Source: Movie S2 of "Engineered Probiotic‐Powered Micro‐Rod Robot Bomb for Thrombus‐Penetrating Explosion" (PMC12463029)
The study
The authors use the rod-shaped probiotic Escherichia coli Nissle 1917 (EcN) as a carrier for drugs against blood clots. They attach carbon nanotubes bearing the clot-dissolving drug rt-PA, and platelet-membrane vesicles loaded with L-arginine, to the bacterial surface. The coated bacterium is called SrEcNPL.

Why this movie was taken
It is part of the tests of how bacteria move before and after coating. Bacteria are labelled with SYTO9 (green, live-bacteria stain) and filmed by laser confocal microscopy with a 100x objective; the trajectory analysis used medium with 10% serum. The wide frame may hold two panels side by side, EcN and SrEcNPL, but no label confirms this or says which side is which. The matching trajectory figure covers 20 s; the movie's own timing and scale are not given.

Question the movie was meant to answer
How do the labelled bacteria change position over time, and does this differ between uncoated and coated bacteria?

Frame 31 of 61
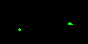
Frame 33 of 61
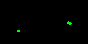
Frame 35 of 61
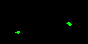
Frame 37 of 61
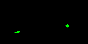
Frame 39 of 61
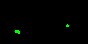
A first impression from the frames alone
The apparent pair is one recording shown with a 30-frame offset. The notes report that all 31 shared images are identical and that the earlier view at frame 31 equals the later view at its first frame. The contact sheets omit the matching opening and closing frames, so this cannot be reconfirmed from them alone. Biologically it means that neither view can serve as an uncoated or coated control, and every difference is a difference in time. It also allows one longer track to be analysed. How or why the file was assembled is unknown, and it is not established that the authors present it as a two-sample comparison.

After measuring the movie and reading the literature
Two bacterial motility panels are one recording
The side-by-side movie meant to compare plain and drug-coated bacteria shows the same image sequence twice, one half 30 frames ahead of the other (31 of 31 shared frames identical), so it cannot show any effect of the coating.

The paper asks whether loading a probiotic E. coli with carbon nanotubes and platelet vesicles slows its swimming. Its worked example is one plain and one coated track over 20 seconds, in Movie S2 and Fig. 4h-i. I could not see the raw recordings, the movie captions or the data behind the summary plots, so cause and extent remain untested.

This movie shows two square views, each with one small green object. They are not two bacteria. Left frames 1 to 31 are identical, pixel for pixel and in place, to the right view 30 frames later: 31 of 31 pairs. One frame either side, overlap falls from 1.00 to 0.58. One image is shown twice, at left 26-27, and recurs at right 56-57 as the first reader predicted. The file is one sequence of 91 time positions cut into overlapping windows, early on the right and late on the left.

The first reader left open whether the authors present this as two samples. Fig. 4h does. Every fifth frame superimposed, from frame 1, turns the right view into the panel labelled EcN and the left view into the panel labelled SrEcNPL. Landmarks read from both panels, including a hole at the same place in each, agree within about one pixel. Two other frame spacings also leave that hole but lack the spikes and cap, so the whole outline is the evidence.

Fig. 4i probably draws the same two tracks, mirrored, with names exchanged: 'EcN' fits the left view (1 of 500 shuffled tracks as good) and 'SrEcNPL' the right (0 of 500); opposite pairings are at chance. This is inference. Vertices were read by eye, and the second match fails unless the axes are scaled separately.

Biologically, neither view can be the control for the other. Path length is equal (46.9 and 47.1 px); net squared displacement (149 and 223 px2) differs because different stretches of one walk are shown. The illustration carries no information on coating. Fig. 4j-l state n = 3 and may rest on other data; they are neither supported nor refuted. Clot penetration and targeting were measured differently and not examined.

Of four other movies, two were testable and neither shows duplication. I found no statement of reuse in the passages read and no correction in one search; the related Fig. S13 image could not be opened. Overlapping images under different condition names are a known category of publication error (PMC4941872). What is new is this instance. It concerns data presentation, not biology, and says nothing about intent.

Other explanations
1) Two independently recorded bacteria: excluded. Noisy 6-14 px shapes match exactly in 31 of 31 pairs, against at most 1 at any other lag. <0.001.
2) Codec or decoder copying one half into the other: the copy is displaced 44 px and 30 frames, the non-overlapping frames differ, and Fig. 4h, a separate file, carries the same overlap. <0.01.
3) A deliberate time-offset display of one bacterium: Fig. 4h labels its panels EcN and SrEcNPL, and the text cites Movie S2 for the trajectories of both. No caption was available. About 0.02-0.03.
4) Wrong data shown in movie and Fig. 4h, but correct independent data behind Fig. 4j-l (stated n = 3): not tested, not excluded. The probable Fig. 4i match weighs mildly against an error confined to the display.
5) Object not a bacterium or not swimming: not tested; irrelevant to the identity.

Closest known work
PMC4941872 (opened): survey of image duplication; its category II covers microscope images with a region of overlap presented as different conditions. Same: overlapping data under two condition names. What is left as new: this instance, an overlap in time within a movie, and its link to Fig. 4h.
PMC12463029 (source, opened): presents the two views as two conditions.
Not opened: PMC12505991 (journal screening for duplicates), PMC13558592 (detection of duplicated video frames), PMC6023875 and PMC12462955 (motility of cargo-carrying E. coli).

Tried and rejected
- Other lags: none beyond single matches caused by the repeated image.
- Full 61-frame projection as source of Fig. 4h: too thick, no hole.
- The hole alone is not specific: stride 3 from frame 2 and stride 6 from frame 4 also leave only a hole at (21,28). They fail on other landmarks (no top cap at y=14, no right spike at x=28,y=24), which stride 5 from frame 1 has.
- Fig. 4i with common axis scaling: EcN-left good (0.24, lowest of 12 shuffles 0.44); SrEcNPL-right fails (0.81; 10 of 12 shuffles fitted better). It matches only with independent axis scaling, chosen afterwards.
- One of 500 shuffles fitted 'EcN' slightly better than the left track (0.0255 against 0.0275).
- Repeats in s001 and s003: none.
- Fig. S13 image: not viewable.

